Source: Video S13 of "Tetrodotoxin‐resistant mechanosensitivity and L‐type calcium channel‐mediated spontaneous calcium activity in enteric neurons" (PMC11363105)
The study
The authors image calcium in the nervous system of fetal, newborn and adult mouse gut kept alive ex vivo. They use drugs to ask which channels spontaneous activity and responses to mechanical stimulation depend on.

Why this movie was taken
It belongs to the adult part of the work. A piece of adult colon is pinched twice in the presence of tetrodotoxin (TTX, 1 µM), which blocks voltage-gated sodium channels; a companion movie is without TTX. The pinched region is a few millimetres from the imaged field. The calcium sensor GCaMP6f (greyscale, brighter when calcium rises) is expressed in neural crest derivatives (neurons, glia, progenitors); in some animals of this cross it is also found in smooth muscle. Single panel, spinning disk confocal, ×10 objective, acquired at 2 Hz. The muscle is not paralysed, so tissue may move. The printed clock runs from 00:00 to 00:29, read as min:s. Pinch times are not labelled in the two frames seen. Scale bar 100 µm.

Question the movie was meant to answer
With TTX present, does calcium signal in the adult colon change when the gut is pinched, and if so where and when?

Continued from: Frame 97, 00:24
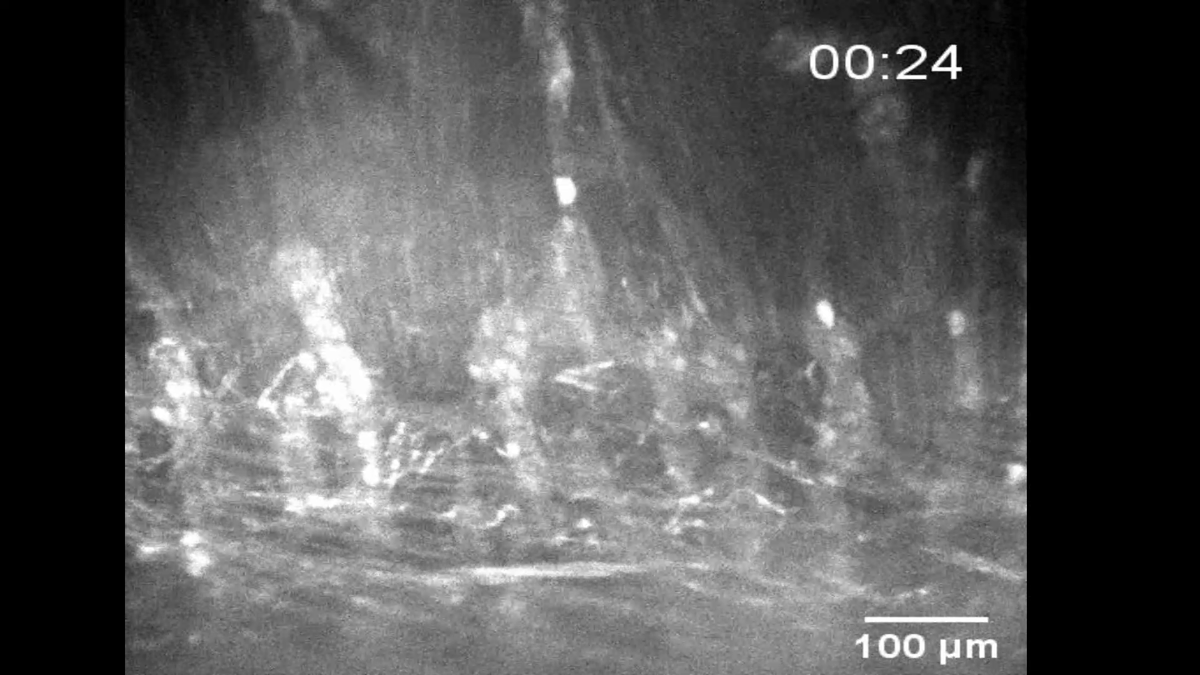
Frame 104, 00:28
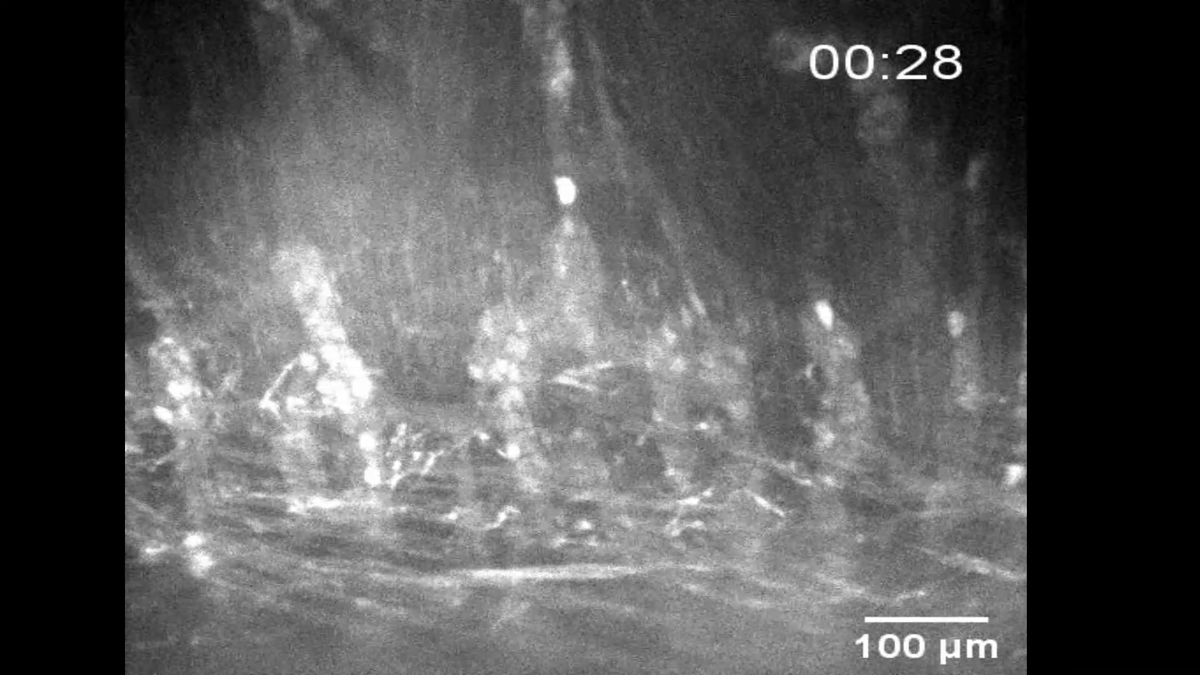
The left-hand ganglia are late in a slow recovery that is still under way. The lower strands, their bridge and the far-left ganglion lose another 5–6% over these four seconds, somewhat slower than before in the strands but not yet flat, while the thick core slips by about 2%, a loss that bleaching could largely explain. Its rounded cells become a little easier to tell apart. The core remains bright about twenty-two seconds after the first response, so some cells may still be clearing calcium while others simply carry more sensor or have moved into focus.

The slender fibre below the right-hand ganglia, which had brightened repeatedly, is now silent. A compact body below the central ganglia still brightens briefly near 00:25 and fades again; the wall is almost still, so local calcium activity is possible, but the object is small and lies at the edge of focus.

The central ganglia stay nearly steady, and the wall neither jolts nor moves more than about a micrometre. With the recording almost over, no second pinch has visibly reached this field. The displacement at 00:07 ran back toward the resting position, so it reads better as recoil than as a second pinch.

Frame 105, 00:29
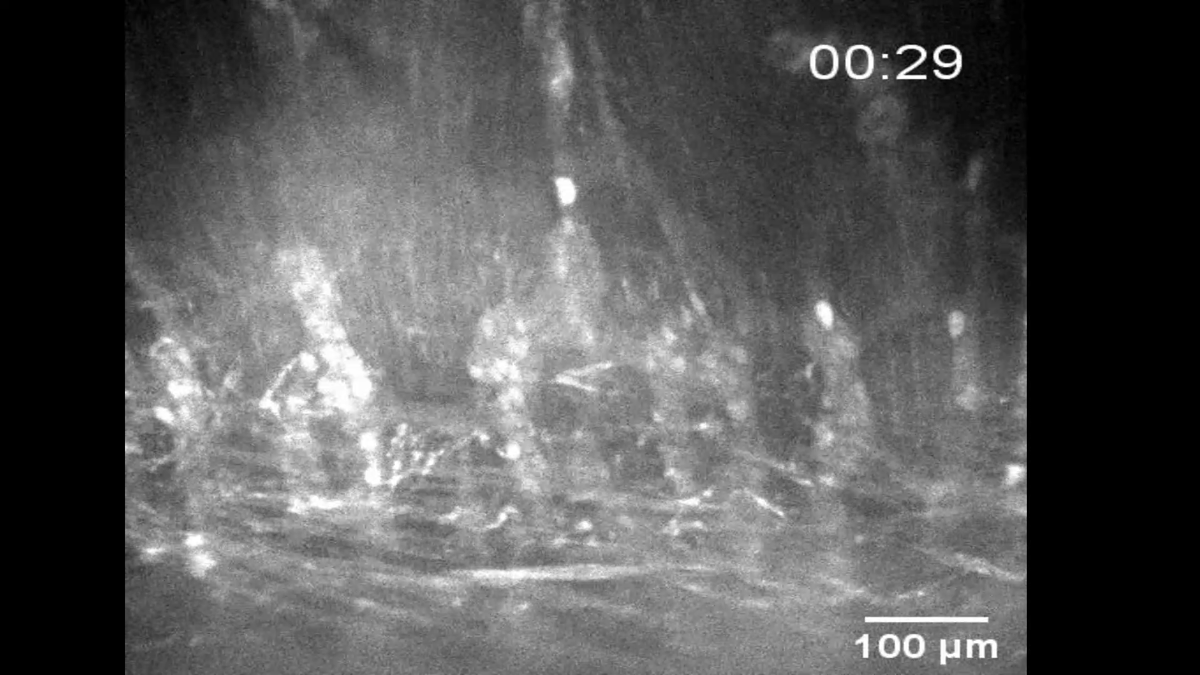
The plexus ends the recording quietly. Over this last half second no ganglion cell flashes and the left-hand core and its neighbours keep their positions; the interval is too short to show whether their slow decline has stopped. Only a compact body below the central ganglia brightens slightly.

Across the movie, the answer is a qualified yes. Calcium rose in the left and central ganglia within about a second of the wall being jolted, most where the wall moved most, and hardly in the right-hand ganglion. The central meshwork lost about half its gain in some four seconds, and the left stayed raised for many. Voltage-gated sodium spikes sensitive to TTX therefore seem unnecessary for at least part of this response. Direct deformation is one route: colonic distension raises calcium in most myenteric neurons, an effect reduced by gadolinium (PMC9991307). Transmission between cells is not excluded, because in a recording from this study with synapses blocked a similar jolt brought no obvious brightening, though fewer ganglion cells were in view.

A single fibre in the muscle also showed repeated local calcium transients under TTX. Because the wall only partly returned, different sensor-rich cells now in focus may account for some remaining left-hand brightness. A second response was not resolved.

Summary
The myenteric plexus senses deformation of the gut wall and normally uses sodium spikes to carry signals along the colon. Here TTX blocks TTX-sensitive sodium channels, leaving TTX-resistant channels, calcium entry, store release, glia and muscle as possible routes. From 00:00 to 00:05 the ganglia were quiet, apart from a few steadily bright somata. At 00:06 the wall was jolted, probably by a pinch, and within about half a second GCaMP6f brightened in the left and central ganglia and their connecting strands, hardly in the right-hand ganglion. The wall was displaced most at the left (about 25–30 µm) and least at the right (13–18 µm), and began to recoil by 00:07. The lower central meshwork lost about a fifth of its gain in the first second and half within about four. The left-hand ganglia stayed near saturation at 00:12, then dimmed over many seconds: strands and their bridge first, the thick core later and little. They were still declining near 00:28, above the starting level. Meanwhile a slender fibre below the right-hand ganglia fired repeated local calcium transients between about 00:09 and 00:22. The wall ended 10–28 µm from its original position, so slow clearance and a changed focal plane may both contribute to the remaining brightness.

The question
The movie answers this partly. Calcium signal does change with TTX present: left and central ganglia and strands brighten as focus returns at 00:06, the centre declines from 00:07, and the left stays bright at 00:12 and declines to the end. The link to a pinch is inferred from the jolt, because pinch times are unlabelled. Onset is hidden by blur, and no second response is resolved. The movement at 00:07 ran back toward rest, so it is probably recoil; in the companion without TTX the two pinches come 74 s apart, longer than this whole clip, so this clip may show only one. In that companion, ganglia also brighten within one frame of each jolt, so TTX does not visibly abolish the fast response, but different tissue, saturation and movement prevent comparison of size. With synaptic blockers, a similar jolt in another field brings no obvious brightening. Movement alone therefore need not produce such a rise, and transmission between cells may contribute to it. Which cells or channels are responsible cannot be told.

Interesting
Recovery differs between regions: the central meshwork halves within about four seconds, while the left-hand ganglia take many more. Uneven stretch, slower clearance or a glial contribution could explain this; in mouse colon, glial activity can outlast neuronal activity (PMC4639702). I am fairly confident of the difference, less of its size because the left saturates, and much less of its cause. Separate neuronal and glial sensors, with strain mapped from wall displacement, would test it.

A single slender fibre in the muscle fires about five brief transients after the jolt, at separate sites along its length; one moves about 20 µm in roughly a second. Confidence in the events is high, but in cell type low: muscle, glial process and nerve fibre all remain possible. It was not clearly in view before the jolt, so its activity may be spontaneous. Longer recordings before the pinch, store blockers and later staining would help.

A few isolated somata stay bright before and after the jolt. They may have high sensor expression, persistently raised calcium or damage. Saturation could hide responses or recovery in them, so their steadiness proves little. Ratiometric imaging and a viability dye would distinguish these.

